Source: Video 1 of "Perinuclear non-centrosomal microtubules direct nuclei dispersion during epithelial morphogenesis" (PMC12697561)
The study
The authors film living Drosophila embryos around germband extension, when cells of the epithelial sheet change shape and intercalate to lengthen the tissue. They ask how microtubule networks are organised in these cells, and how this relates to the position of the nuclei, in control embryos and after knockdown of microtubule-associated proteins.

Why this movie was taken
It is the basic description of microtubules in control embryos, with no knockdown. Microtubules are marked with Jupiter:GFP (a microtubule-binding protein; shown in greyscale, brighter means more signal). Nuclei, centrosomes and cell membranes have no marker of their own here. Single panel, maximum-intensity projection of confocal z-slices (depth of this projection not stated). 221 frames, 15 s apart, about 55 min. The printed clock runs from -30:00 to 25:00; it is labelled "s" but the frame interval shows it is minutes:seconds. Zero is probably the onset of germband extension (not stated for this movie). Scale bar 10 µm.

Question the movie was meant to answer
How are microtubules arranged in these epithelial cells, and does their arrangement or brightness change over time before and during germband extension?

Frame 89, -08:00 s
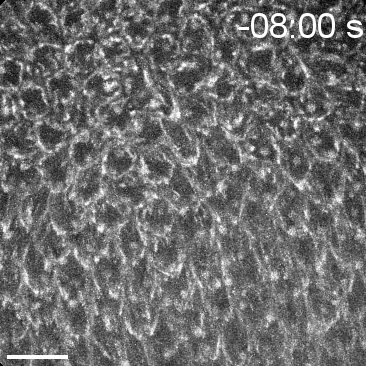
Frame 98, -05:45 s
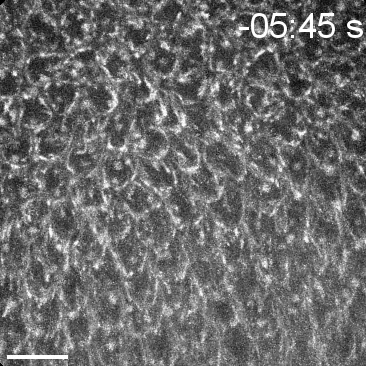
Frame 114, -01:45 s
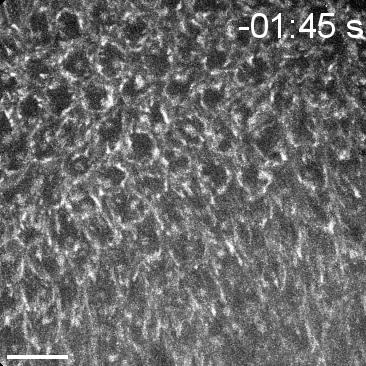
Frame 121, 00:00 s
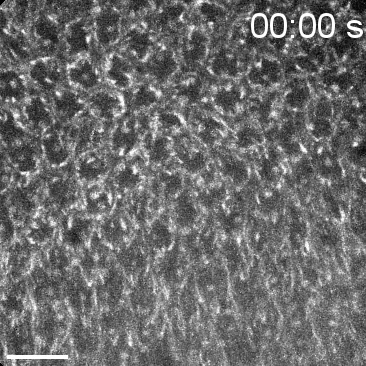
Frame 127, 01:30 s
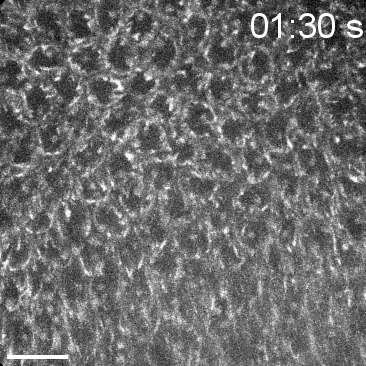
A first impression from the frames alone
One cell keeps a one-sided microtubule crescent for about 9.5 minutes, probably built from a cluster of foci. Seen: at -08:00 (frame 89) a cluster of bright foci lies beside a small dim area. By -06:30 a smooth bright crescent sits in about the same place. A crescent on the same side of what looks like the same dim interior is present at -05:45, -05:00, -03:30, -01:45, -00:15, 00:00, 01:15, 01:30 and 03:00. A patch or short arc that may be its remnant follows at 04:30 to 06:00. The notes described pieces of this separately; linked, it is one asymmetric structure lasting at least 9.5 min and surviving two sideways swings of the tissue, while nearby rims change within 15-60 s. Known: individual microtubules usually turn over in seconds to minutes, so such persistence suggests stabilisation, repeated regrowth from one site, or a lasting geometric constraint. Inference: a local noncentrosomal organising site (a Patronin cluster, for example) or an off-centre nucleus leaving cytoplasm on one side. It could bias nuclear position in that cell.

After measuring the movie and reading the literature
One nucleus's lopsided microtubule crescent is not exceptional
In one living fly embryo, the microtubules beside one nucleus stay brighter on the same side for about 13 minutes while the tissue sways, but equally long-lived lopsidedness is found around a quarter of the nuclei measured and, just as often, around random points in the tissue.

Two tests come out against the finding's importance. Long one-sided runs (9.5 min or more) are no commoner around dim interiors (14 of 54) than around random points in the same tissue (27 of 108), and random points have slightly higher autocorrelation. The tests that would settle mechanism (nuclear, membrane, centrosome and Patronin markers, z-slices, bleaching) cannot be run on this movie. No independent control exists: the control panels of Videos 2 and 3 are this embryo.

The observation itself is right for the one cell named. Its dim interior, probably the nucleus, can be followed in every 15 s frame from 80 to 150. The rim on its right is brighter than on its left in 53 of 53 frames from 89 to 141, about 13 min, while tissue drift reverses strongly. A tracker that ignores the cell's own rim shows the same crescent, so it is neither a series of different cells nor tracker lock-on. A stricter count gives 9.5 min.

Three parts of the account change. The cell is a strong example, not an exception: its amplitude is matched or beaten by 8 of 108 random points and one other interior of 54, its run length by 27 random points and 13 other interiors. It is not simply built from foci: it goes from foci to crescent, back to foci, to crescent, then to a spot, so a site persists and polymer identity is unknown. And neighbours are not all changing within a minute: median autocorrelation is still 0.22 at 6 min.

The likeliest reading is a dense patch of slow microtubule texture moving with the tissue. The source paper already shows that perinuclear microtubules are stable, by acetylation, colchicine and bleaching. Directions of 15 persistent interiors disagree, against curvature, illumination or planar polarity. Tilt of this nucleus, or rims of two adjoining cells, remains possible.

One lead is left in this cell: two earlier asters lie on the sides of the later main and minor rim peaks. Across 56 cells this link is absent, and in the 24 most one-sided it is a trend only, p=0.054. The Patronin idea is untested; the paper's control Patronin images show cortical signal and scattered puncta, with no lateral cluster I could see. The interior shows no net shift relative to its tissue, so an effect on nuclear position is unsupported.

All figures of the paper were viewed. Fig. S1B shows partial arcs as stills, the nearest known picture. New is only the timed duration in one cell. Interest is low.

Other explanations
Rivals overlap; probabilities do not sum to 1.

1) Side of one centrosome (about 25%). For, in 1 cell: broad asters in frames 29-50 at about -5 to -32 and 140 to 150 degrees, later rim peaks at about -20 to 0 and 140-160 degrees; compact spot at the end. Against: no link in 56 cells (p=0.35), only a trend in the 24 most one-sided (p=0.054), rim second harmonic opposite in sign (-0.29 vs null 0.03), profile correlation 0.02. No centrosome marker.

2) Tilted or off-centre nucleus projecting one wall brighter (about 25%). For: maximum projection; U-shaped rims in curved lower rows. Against: directions differ between cells; mean interior offset from tissue in x was -0.45 px in the first ten frames and -0.69 px in the last ten. Tilt cannot be excluded without z-slices.

3) Patronin-type noncentrosomal organising site, the first reader's idea (about 7%). For: foci precede the smooth crescent. Against: foci also re-appear in the middle; control Patronin:GFP in the figures (Figs 4C, 5A, 7F, S2G, S5B) looks cortical and as scattered puncta, with no single lateral cluster per nucleus that I could see. Not testable here.

4) Two adjoining cells' rims, or material between cells, seen as one band (about 15%). The random-point result makes this more credible. Needs a membrane marker.

5) Different cells passing through one place, or tracker lock-on: rejected for this cell; below 3%.

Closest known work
NEAREST OPENED: PMC12697561 (source; passages and all figures). Same cells, same stable perinuclear population, arc-like pools pictured in Fig. S1B. What is left as new is only the duration, about 13 min, of one cell's one-sided crescent followed frame by frame; and that duration is not unusual for the texture of this embryo.

PMC8253823 (passages opened): salivary placode cells where one of two centrosomes keeps nucleating and released microtubules are captured. Same: microtubule asymmetry within a cell, release from centrosomes. Differs: later stage, other tissue, not the nuclear rim.

PMC11450824 (passages opened): nuclei as bumpers in germband extension, dispersion needs microtubules. Passages returned do not describe perinuclear asymmetry.

Abstract openings only, not opened: PMC5414183 (microtubules push the oocyte nucleus), PMC5093320 (apical microtubule alignment follows cell shape).

Cited by the source for nuclear baskets (Warn and Warn 1986, Harris and Peifer 2007, Hampoelz 2011): not returned by my searches, not opened.

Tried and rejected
- Persistence special to nuclei: rejected. Runs of 9.5 min or more at 14 of 54 interiors and 27 of 108 random points; median run 4.75 vs 6.75 min (p=0.096); autocorrelation at 1, 3 and 6 min higher at random points (p=0.013, 0.006, 0.021). With the rim-seeing tracker: 7 of 50 interiors vs 12 of 47 random points.
- This cell as unique: rejected (see counts in observation details).
- Aster axis predicts crescent direction: p=0.35 (n=56), p=0.054 (n=24); second harmonic opposite in sign; profile correlation 0.02.
- Common direction across interiors: not found (0.20, n=15).
- Crescent moving the nucleus: no net shift relative to tissue. The rho 0.44 (p=0.0004) between rim asymmetry and offset counts as possible evidence for a link, but an off-centre measuring circle would also produce it, so it is not used.
- Knockdown panels as a test: confounded by bright centrosomes.
- Saturation: about 0.4% of pixels, stable, clock and label text included.
- My first version said persistence reflected the stable perinuclear basket of several cells; narrowed after a check.

